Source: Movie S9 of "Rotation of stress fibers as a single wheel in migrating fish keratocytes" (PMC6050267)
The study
The authors culture keratocytes, the wound-healing cells of fish skin, from scales of a Central American cichlid. They image the actin cytoskeleton in live cells and test what the stress fibers (actomyosin bundles in the cell body) do during crawling, using a drug, cutting and laser ablation.

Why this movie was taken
It is the comparison for experiments in which stress fibers were ablated directly. Here a pulsed 355 nm laser was aimed outside, but close to, the stress fibers of one migrating cell. Grey signal is Alexa phalloidin, loaded into the live cell by electroporation; it labels filamentous actin. The paper describes a crescent-shaped lamellipodium at the front and a cell body with stress fibers at the rear. Single panel. In the matching figure, irradiation runs from 21 to 40 s; no images could be taken during it. The legend says a yellow circle marks the irradiated spot. Playback is 30 times real time; frame interval and scale are not stated for the movie.

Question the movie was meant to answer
Does laser irradiation near, but not on, the stress fibers change the cell's migration or not?

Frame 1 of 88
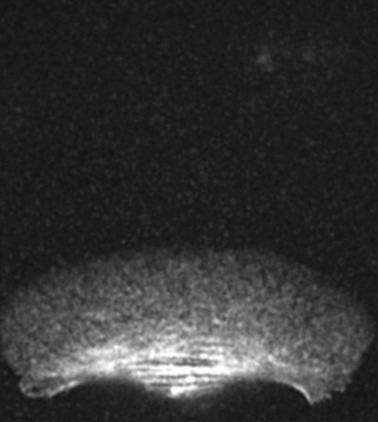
This fish keratocyte is polarised for crawling, with a broad crescent of lamellipodium facing open substrate and a compact cell body behind it. In keratocytes generally, actin polymerises into a branched network at the leading edge and pushes the membrane forward, while adhesions hold that network nearly still relative to the substrate. Toward the rear, the network is disassembled and partly gathered by myosin II into contractile bundles. In keratocytes these stress fibers link adhesions on the left and right and lie across the direction of migration, so they pull mainly inward rather than dragging the rear forward [PMC12582641].

Phalloidin shows both actin systems here: a fine, even meshwork fills the lamellipodium, and several bright parallel stress fibers cross the cell body at right angles to the front–rear axis. The signal thins out at the front, probably because the newest filaments there have bound little of the slow-binding phalloidin. The rear margin is scalloped on either side of the body and edged with actin, consistent with a boundary under tension between the two trailing corners.

The fibers are intact and the cell is nearly symmetrical, with no irradiation circle showing, so this is its starting state. One frame cannot show speed. The laser pulses beside the fibers will test whether nearby light, heat or local damage alone alters migration while the fibers themselves are spared.

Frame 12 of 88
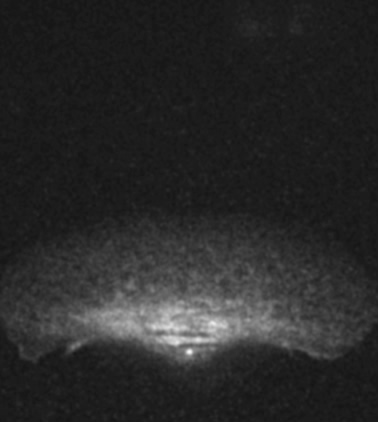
The keratocyte is crawling steadily. Front and rear each advance by about 2% of the cell's front–rear length per frame, so the crescent keeps its shape. Within it, the actin moves at graded speeds. The lamellipodial meshwork, including a brighter patch, stays nearly in place while the leading edge moves ahead; network close to the body moves forward at about half the cell's speed; and the rear stress fibers keep nearly the full pace. This fits a network gripping the substrate while new actin assembles at the front, and then being caught and carried by the arriving body. It argues against simple field drift, although faint specks ahead shift in the same direction.

At the rear, the trailing corners pull in and their actin-lined edges shorten, especially on one side, so adhesions there are probably releasing under tension. The stress fibers stay parallel and unbroken, and those at the front of the band lag slightly behind those at its rear. An actin spot at the very back fades, leaving a neighbouring one as the rearmost.

The overall dimming includes the specks and partly reverses, suggesting focus or exposure rather than actin loss. No irradiation circle has appeared, so this still looks like baseline migration.

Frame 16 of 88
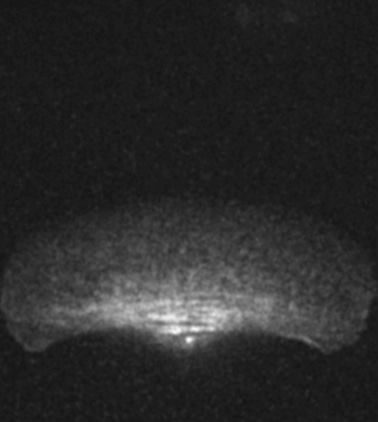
The keratocyte keeps gliding forward, tidying its rear as it goes. The leading edge and cell body advance by similar amounts, while a small F-actin patch in the lamellipodium hardly moves before it grows faint, so the stress-fiber zone closes on it. This strengthens the idea that the network is held to the substrate and probably feeds into the fibers as the body arrives. The faint specks ahead advance about as far as the cell, so they may belong to another moving cell rather than reveal field drift.

On one flank, an actin-lined spur beside the trailing corner shrinks and merges into a smooth, concave rear margin. A lingering adhesion there has probably let go, letting cortical tension straighten the edge. The opposite trailing margin keeps its taut actin lining.

The stress fibers stay parallel and unbroken; their brightening and fading affects the whole cell, so it does not show assembly or loss. No irradiation mark is visible, so this still reads as baseline crawling.

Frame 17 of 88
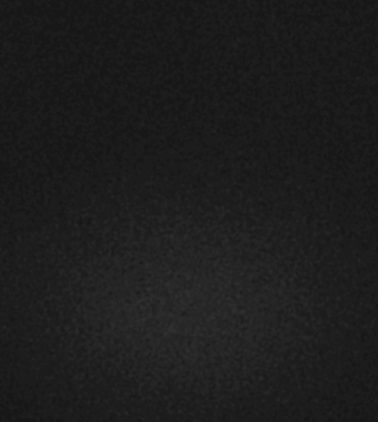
The keratocyte's behaviour can't be read at this moment. The lamellipodial meshwork, stress fibers and trailing corners all vanish together within one frame, leaving only a broad, featureless glow around where the cell was. Depolymerisation is a poor explanation, since phalloidin stabilises filaments and actin would not be lost evenly across the whole cell in one step. The blackout more likely marks the start of irradiation, when imaging was interrupted, with the glow probably coming from defocused or scattered light. No circle marks the target yet, so this frame doesn't show where the pulses land.

Underneath, the cell is probably still assembling actin at the front and contracting at the rear, while the pulses may sever or heat a small part of the network beside the fibers. The last clear view is therefore the reference: parallel, unbroken fibers and a smooth, nearly symmetrical crescent. When imaging returns, the fibers' continuity and the distance covered by front and rear will show whether the cell kept crawling.

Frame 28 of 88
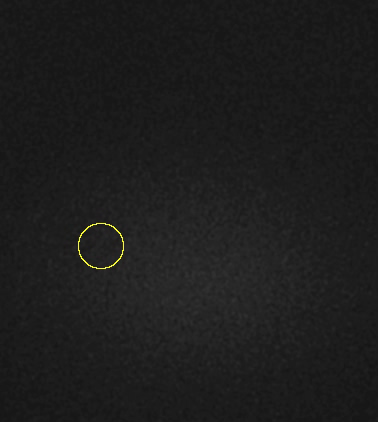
The keratocyte is still hidden, but it is still crawling: the centre of its diffuse glow moves forward steadily, by nearly a fifth of the cell's front–rear length since the blackout began. That is close to the pace before it, with no pause longer than a frame or two. The glow is too blurred to show front and rear separately, so it reports only the movement of the labelled actin as a whole.

The irradiation target is now marked. The circle sits to one side of the glow and somewhat ahead of its brightest part. If that brightest part comes from the actin-rich cell body, the pulses are falling on the flank rather than on the stress fibers, as the control intends. With no fiber, edge or corner resolved, the frames can't confirm this. The circle appears about ten frames into the blackout, so it doesn't by itself fix when the pulses started.

A 355 nm pulse can sever or heat filaments locally. In keratocytes generally, lamellipodial actin turns over within tens of seconds, so a small gap there could refill quickly, while spared fibers would keep their tension.

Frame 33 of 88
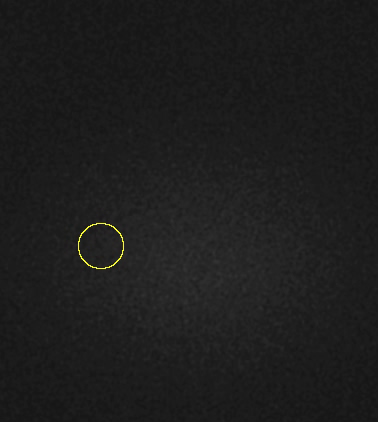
The keratocyte keeps crawling under the blackout. The glow's centre moves forward in every frame, at the same pace as since the blackout began and close to the speed of the visible cell before it. The glow neither collapses nor brightens sharply, so the labelled actin as a whole is neither lost nor gathered, though no fiber, lamellipodial edge or trailing corner can be made out. Light this blurred would hide a small gap, so local filament damage can't be ruled out.

The target stays fixed in the field, beside the brightest part of the glow. Since the cell is advancing, its body is sliding past the spot, so pulses aimed there would reach progressively more rearward parts of that flank. Lamellipodial actin gripping the substrate would move little, however, so the same patch of network could be hit repeatedly while new actin assembles ahead of it. Whether the fibers were spared must wait for a sharp image.

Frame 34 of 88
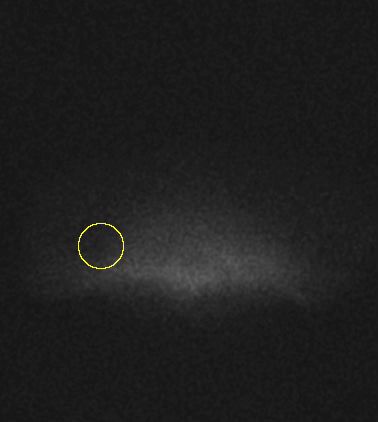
The keratocyte has come through the blackout still spread and polarised. Its F-actin reappears as a wide band with a scalloped rear margin, bulging at the body and extending toward a trailing corner on each side. A cell that had lost its contractile balance or detached on one flank would probably look lopsided or rounded, so the rear is probably still held under tension between its corners. The rear margin now lies about a third of a cell length ahead of where it was in the last clear view, so retraction averaged about its earlier pace while the cell was hidden. The signal returns across the whole cell in one step, which marks imaging resuming rather than filaments assembling.

The target lies to one side of the brightest actin, which supports the earlier reading that the pulses fell on the flank and spared the central body. The network inside the circle is dimmer than the body, but thin lamellipodium would be too, so local filament loss remains unproven. The cell is still too defocused to show whether individual stress fibers are continuous.

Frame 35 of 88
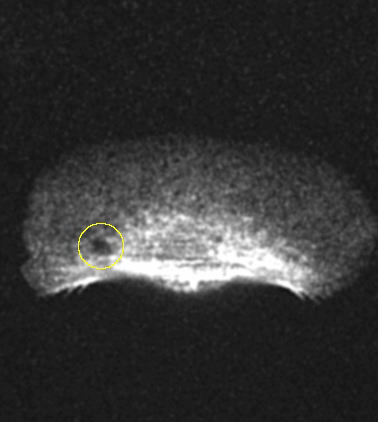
The keratocyte has taken a small local wound in its actin network, but its stress fibers have been spared and it has kept crawling. Front and rear are both about 40% of a cell length ahead of the last clear view before the blackout, a pace at least equal to that before irradiation. A discrete dark hole shows inside the target, in the flank meshwork just ahead of the bright fiber band, and spans a little over a third of the circle. This strengthens the case for a real laser effect, which the blurred view left open. The pulses may have severed or vaporised filaments there, or only bleached the phalloidin; one frame can't separate these.

The hole hasn't torn open, so the surrounding network is probably under little tension or well held to the substrate. The fibers still run parallel across the body without a visible gap, though the brightest are too saturated to exclude a fine break. Both trailing corners remain spread, with actin-rich spikes along a concave rear margin, so contractile balance seems largely preserved.

The outer edge of the irradiated flank has drawn in, however, by about 5% of the cell's width since the last clear view, and has a notch beside its corner; the opposite edge has not. Local damage may have weakened spreading there, but it could also be ordinary shape change hidden by the blackout.

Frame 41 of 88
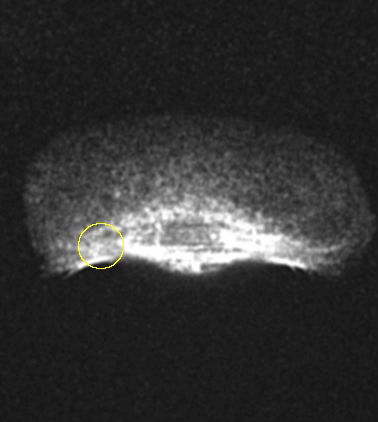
The keratocyte keeps crawling, and the small gap in its flank actin closes as it goes. Front and rear advance by nearly equal distances, so protrusion and retraction remain coupled despite the nearby irradiation. The gap's signal matches the surrounding network within about three frames, probably three to four seconds, and then exceeds it as denser actin and the concave rear margin enter the circle. Its last dark remnant shifts forward and toward the body at about half the cell's speed, as does network at similar depth ahead of the fiber band, so the damaged patch is probably being carried forward with that network. Since the fading begins before the cell's appearance sharpens, focus alone is unlikely to explain it. The body's dense actin arriving from behind probably accounts for much of the refill; new assembly or phalloidin rebinding after bleaching could add to it.

The stress fibers remain parallel, with no visible recoil or widening break. On the irradiated flank, the notch smooths out and the corner draws inward, probably as adhesions release during ordinary retraction, and the outer edge does not spread again. A dimmer zone framed by actin becomes clearer in the body, as does a fine bundle toward the opposite corner; a focus shift could reveal both, so neither proves remodelling. So far, damage beside the fibers hasn't stopped migration.

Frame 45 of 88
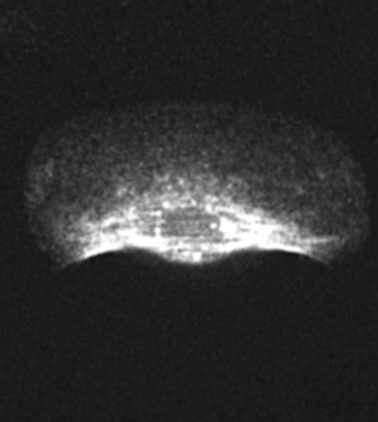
The keratocyte keeps crawling at an even pace, and the flank that was irradiated now looks like working actin again. The front and rear both move forward while the crescent shape holds. Two bright actin spots, one in the body and one at the rear tip, advance by similar small steps, so the contractile body is carried along as a unit, unlike the nearly stationary lamellipodial patches seen earlier.

Where the gap had been, no hole remains as the body passes. Streaks of actin there extend outward from the fiber band, probably because the network is being swept together and aligned by myosin II, though sharper focus on the body may also reveal existing bundles.

Both trailing corners draw inward and their ragged spikes smooth into taut arcs, which fits adhesions releasing under tension. Since this happens on both flanks, it looks like ordinary retraction rather than a laser effect. The fibers remain parallel, with no visible recoil. The dimmer lamellipodium is probably focus, not actin loss.

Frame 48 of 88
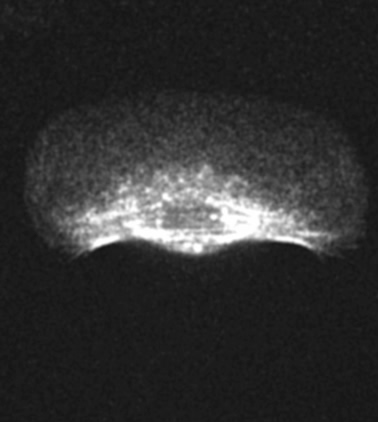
The keratocyte keeps translating as a unit, with protrusion still matched by rear retraction: the rear tip and the actin spots in the body advance by about the same small distance, and the lateral spread is unchanged. The spots also keep their spacing around the dimmer zone, so the contractile body is being carried forward with little short-term rearrangement. Stress fibers in keratocytes surround the nucleus [PMC12582641], so that zone is probably the nucleus, seen when focus lies above the ventral fibers.

Ahead of the body, the lamellipodial network stays nearly fixed to the substrate and even slips slightly rearward, and it does so alike on both flanks since the cell reappeared. The irradiated side is therefore still gripping and feeding network to the body much as its partner does.

Bundles behind the dimmer zone fade and then return as continuous lines. Because the lamellipodial meshwork sharpens in the same step, the focus has probably dropped toward the substrate, rather than fibers breaking and rebuilding. Fine actin spikes reappear at both trailing corners too, so the smoothing I attributed to adhesion release may have been partly a focus effect.

The corner on the irradiated flank draws in somewhat more than its partner, but the cell doesn't visibly turn. No gap reopens there, so crawling still appears unaffected by the nearby pulses.

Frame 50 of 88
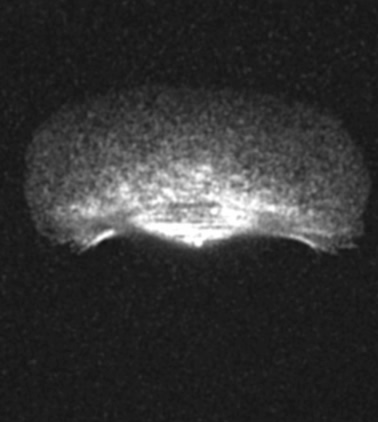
The keratocyte is still crawling as one piece: its leading edge, the actin spots in the body and the rear tip advance by similar small steps. A bright clump of lamellipodial F-actin just ahead of the body barely moves, so the body closes on it, as it did before irradiation. The network there is probably still gripping the substrate, and a spike at one trailing corner also stays nearly in place, likely held by a lingering adhesion.

Several fine, parallel stress fibers now cross the dimmer zone. The lamellipodial meshwork brightens at the same time, so focus has probably moved closer to the substrate, uncovering existing ventral fibers that run beneath the nucleus rather than showing new assembly.

The actin linking the body to both trailing arcs dims. Because both sides dim without recoil or a change in cell width, focus explains this better than broken bundles. Crawling still shows no visible laser effect.

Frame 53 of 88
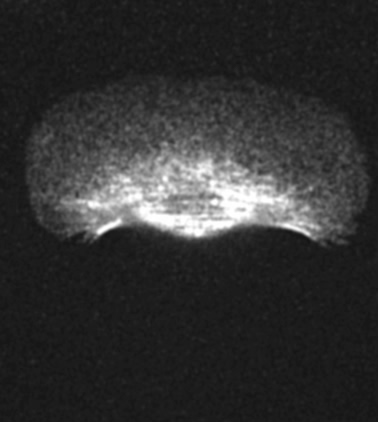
The keratocyte keeps gliding without visible disturbance: the leading edge, rear tip and a bright actin spot in the body all advance by about the same small step, and cell width barely changes. The lamellipodial F-actin clump ahead of the body moves only about half as far as the body, so the gap between them narrows. Network further forward still hardly moves, so the clump has probably entered the zone where substrate-held actin is picked up and accelerated by the arriving body.

On the irradiated flank, a diffuse actin patch beside the body sharpens into a thin streak parallel to the stress fibers while advancing less than the body. Myosin II could be aligning network into bundles there, but the fibers also look crisper, so focus may contribute. The rearmost knob blunts into a smoother margin, and both trailing arcs move forward, still taut and actin-lined. The fibers show no visible break or recoil, which fits a contractile system left working after nearby irradiation.

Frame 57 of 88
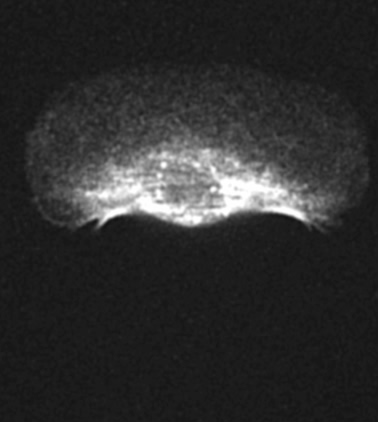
The keratocyte goes on crawling with protrusion and retraction in balance: the leading edge, the actin spots in the body and the rear tip all advance by nearly the same distance, and cell width holds. The F-actin ahead of the body, now at the front of the fiber band, moves at most of the body's speed instead of being overtaken quickly. Actin that had gripped the substrate has probably been captured here and coupled to the contractile body, though it still lags the rear tip a little, so the band is slowly compacting.

A thin oblique bundle becomes distinct along the front of the dimmer zone, then breaks up into short segments as that zone looks larger and rounder. Fibers crossing the zone fade, and the lamellipodium dims too, so focus has probably risen into the thicker body, where actin surrounds the nucleus or organelles; this need not be disassembly.

The trailing corners move forward with the arcs between them still taut, and one corner loses some outer spikes, probably as adhesions release. No recoil or turning suggests delayed laser damage.

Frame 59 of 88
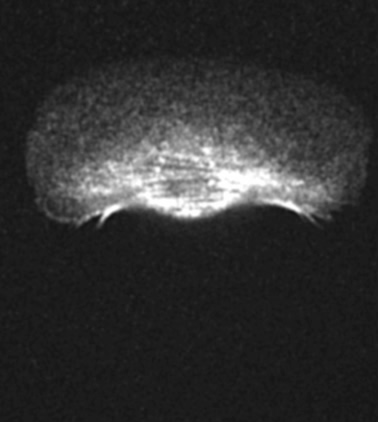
The keratocyte keeps crawling with its stress fibers intact. Several parallel fibers again run unbroken across the dimmer zone within two frames. The lamellipodial meshwork brightens at the same time, while the bright actin spots bordering the zone grow fainter. Focus has therefore probably dropped toward the substrate, leaving the spots, which likely lie higher in the body, out of plane. That supports reading the previous fading as focus rather than disassembly, and fits fibers running along the ventral side, beneath the nucleus or organelles.

The leading edge, body spots and rear tip advance by similar small steps. At one trailing corner, the tip of an actin spike hardly moves while the taut arc beside it draws forward, and the spikes there look more clearly forked. The tip is probably held by an adhesion that hasn't yet released, so the retreating margin leaves it as a short retraction fiber. Spikes at the opposite corner do much the same, arguing for ordinary rear retraction rather than one-sided laser damage.

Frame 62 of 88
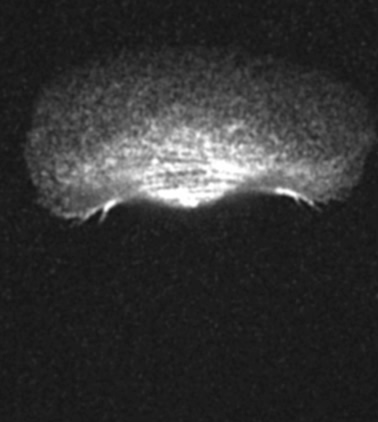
The keratocyte keeps crawling, but its two trailing corners now release unevenly. The leading edge and rear tip advance by similar amounts, while the spikes at one corner shorten and move forward with their taut arc. At the other corner, the spikes advance only about half as far or less. Adhesions there are probably holding longer, so the rear margin becomes slightly lopsided. My earlier note treated the two corners as alike, which no longer holds over this interval. Keratocyte corners often release out of step, and the front doesn't visibly turn, so this alone doesn't suggest laser damage.

In the body, stress fibers now run as closely spaced parallel lines through much of the dimmer zone. Most of this change comes in the last step, as the bordering spots and the flank actin beside the body fade and the meshwork ahead brightens. Focus has probably dropped toward the ventral side again, revealing existing fibers. They show no break or recoil, so the contractile system still appears intact.

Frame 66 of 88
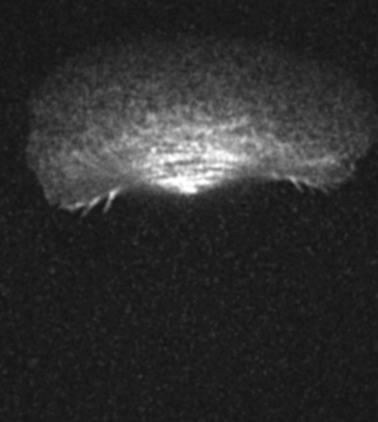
The keratocyte's body is closing on lamellipodial actin that hardly moves. A clump just ahead of the fibers advances only about a quarter as far as the body and draws out into a thin oblique streak. The network there is probably held by the substrate while myosin II shears and aligns it into bundles. It lies further forward than the actin already captured by the body, so the same sequence of grip, then capture, is probably repeating.

The stress fibers move forward, still parallel and without recoil, with a bright spot at one end keeping its place among them, but those at the front of the band advance less than those at the rear, so the lines draw closer together. In this ventral plane, fibers are therefore slowly shifting rearward within the cell, which fits the body rotation known in keratocytes, in which actin near the substrate moves back relative to the cell [PMC12582641], although simple contraction of the band would look similar. Overall dimming makes small losses hard to judge.

The rear margin becomes more lopsided. One corner now moves further than the rear tip, and the actin lining beside it thins as a streak emerges across that flank; the opposite corner still lags, its two spikes intact, probably on unreleased adhesions. The front advances about as far as the rear tip without an obvious turn.

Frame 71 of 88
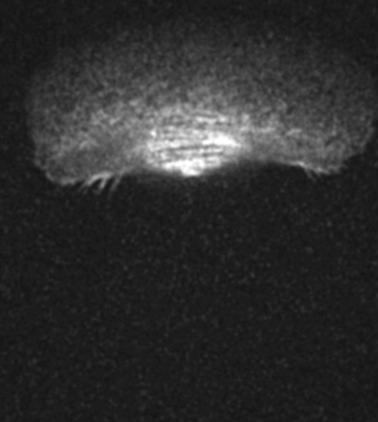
The lagging trailing corner is now catching up. It moves forward somewhat further than the rear tip, while the opposite corner roughly matches the tip, so the rear margin regains some of its symmetry. This supports unequal adhesion release between the corners rather than lasting damage on one side. The spikes of the lagging corner travel forward with the margin instead of staying put. They now look like three or four finer prongs, and the bright actin knot at the base of the inner one fades; probably the cluster of adhesions there is breaking up or slipping under tension.

The stress fibers advance, still parallel and without recoil, with the front of the band again slower than its rear, so the fibers keep packing together. Ahead of them, where the oblique streak lay, several short lines parallel to the fibers appear late in the interval. They could be network that myosin II has aligned as the body arrives, but the fibers sharpen at the same time, so focus may have revealed existing bundles. The streak across the other flank fades, so it was not a lasting bundle in view. The faint front keeps advancing without an obvious turn.

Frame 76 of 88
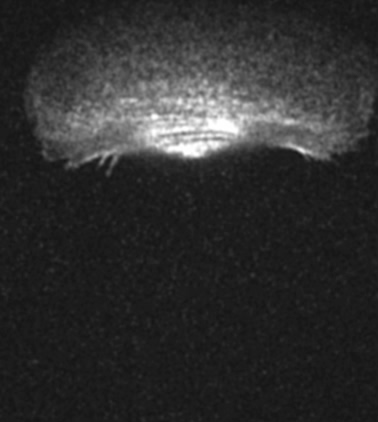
The keratocyte keeps crawling while more of the network just ahead of its body takes on the fibers' orientation. The short lines noted there persist and join into longer, still broken streaks parallel to the stress fibers. These advance only about half as far as the rear tip, so the body is probably sweeping up substrate-held actin that myosin II aligns into bundles. Brighter signal across the cell means focus may add to this. A streak also runs outward across the flank opposite the spiked corner, so its earlier fading was probably a focus effect rather than loss of a short-lived bundle.

At the spiked corner, the outer prongs merge into a smooth, actin-lined edge while the inner two remain, drawn forward with the margin. Some adhesions have probably released and tension has straightened the edge between them. The opposite arc brightens and stays taut. The fibers stay square to the direction of travel, without a visible break or recoil, and cell width holds, so no delayed laser effect appears.

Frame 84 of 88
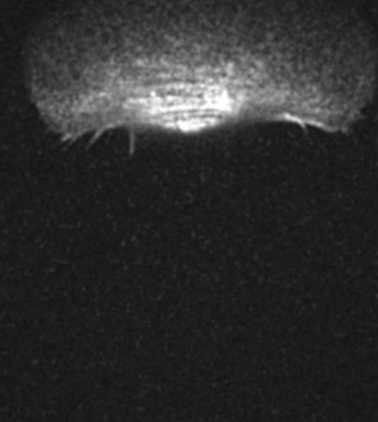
The rear margin is now being drawn forward past its last attachments, leaving retraction fibers at both corners. At the spiked corner, the innermost spike lengthens because its tip advances less than its base, then swings late in the interval from oblique to nearly parallel with the crawling direction. Its tip is probably on a weak adhesion that slips under tension, while its base slides along the margin toward the body. At the opposite corner, a short spur separates from the taut, actin-lined arc, so lagging attachments aren't confined to one side.

The stress fibers advance, still parallel and without visible recoil, but the front of their band covers little more than half the rear tip's distance. The streaks ahead now sit closer behind one another in that band, which supports the idea that the arriving body sweeps up and compacts aligned network. The outward flank streak blurs again, too variable to count as gain or loss. The leading edge is too faint and close to the image border to measure, but steady rear advance still shows no delayed laser effect.

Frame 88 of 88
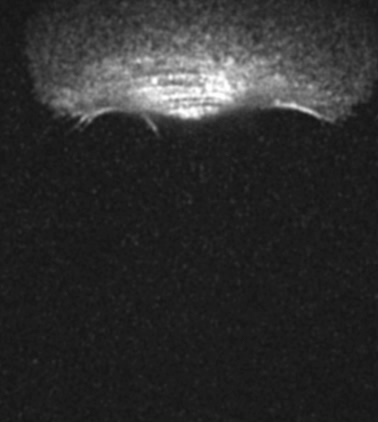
The keratocyte is still clearing its rear attachments. At the spiked corner, the inner retraction fiber swings past the crawling axis to point beneath the body, fastest in the last step. Its tip now moves further than its base at nearly constant length, so it has probably come free and is pivoting. The weak adhesion I proposed no longer seems to hold it. The outer spikes draw together and the arc beside them deepens, while the opposite spur is absorbed into a smooth, actin-lined margin, consistent with release under cortical tension.

The stress fibers and their bright spot advance with the rear tip, parallel and without recoil, and the cell keeps its width. So nearby pulses left a transient local actin gap, but neither broke the contractile system visibly nor stopped migration over what is probably about a minute of follow-up. This supports attributing stronger effects of direct ablation to the fibers themselves, though one cell, and a front now out of view, can't exclude small speed changes.

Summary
The keratocyte crawls by assembling a branched actin network at the front while the rear releases its adhesions. In keratocytes generally, myosin II gathers older network into bundles. Matching the blackout to the figure's 21–40 s irradiation gives roughly 1.2 s per frame, so these times are estimates.

Before irradiation (frames 1–16, about 0–20 s), front and rear advanced together and the stress fibers stayed parallel. Edges and fibers were unreadable during frames 17–33, but the cell's glow kept moving forward at nearly the earlier pace. It was still polarised at frame 34 (about 40 s), and at frame 35 its flank meshwork had a small dark gap beside intact-looking fibers. By frame 38, about 4 s later, the gap's signal matched its surroundings.

The cell then kept gliding to frame 88 (about 105 s). Lamellipodial actin stayed nearly fixed to the substrate or slipped slightly rearward, moved at about half the cell's speed just ahead of the body, and approached full speed in the fiber band. Because the front fibers lagged the rear ones, the band slowly compacted while new streaks joined it. The corners released unevenly, but no fiber visibly broke or recoiled.

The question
The movie favours no marked change in migration. The rear tip advanced by about 1.8% of the cell's front–rear length per frame before irradiation, 2.1% averaged across the blackout, 1.9% in frames 35–48 and 2.0–2.1% afterwards. The front gives similar values up to frame 62. The glow moved forward in every frame of the blackout, so a stop longer than a frame or two is unlikely. The fibers stayed within about 4 degrees of their starting orientation. In the paper's ablation movie (S8), the same measurement shows the fibers swinging by about 25 degrees within some 50 frames of imaging resuming, so a turn of that size would have been seen here.

Frame 35 shows that the pulses left a mark. The outer edge of the irradiated flank also drew in by about 5% of the cell's width across the blackout and did not spread again, while the opposite edge hardly changed; it had not been drawing in before. This could be a local laser effect or ordinary shape change. Focus shifts leave speed changes of 10–20% uncertain, and this is one cell without replicates.

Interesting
1. The flank actin gap filled within seconds without tearing open, and its last dark remnant moved forward at about half the cell's speed. Arrival of the body's denser actin may explain much of this, with assembly or phalloidin rebinding after bleaching as alternatives. I am confident of the refill but not its cause. Testing: compare bleaching with cutting in cells expressing labelled actin, and track speckles.

2. Actin is picked up from a nearly stationary network and accelerated into the fiber band, where fibers drift rearward relative to the cell and pack together. The same speed gradient appears before and after irradiation. Keratocyte bodies rotate with their stress fibers [PMC12582641], so these may be the ventral fibers of a rotating body that slip forward over the substrate, but one focal plane can't separate that from band contraction. I am confident of the gradient. Testing: image in 3D while photoactivating a strip of lamellipodial actin, and repeat with blebbistatin.

3. The flank that drew in during the blackout also carried the corner that lagged at frames 59–66 and later the pivoting retraction fiber. Nearby damage might alter spreading or adhesion release there, although the opposite corner also left spurs, the lag partly recovered, and the network flowed alike on both flanks after irradiation. I am sure of the side, but doubt the laser was the cause. Testing: irradiate either flank or neither in many cells while imaging paxillin or vinculin and traction forces.

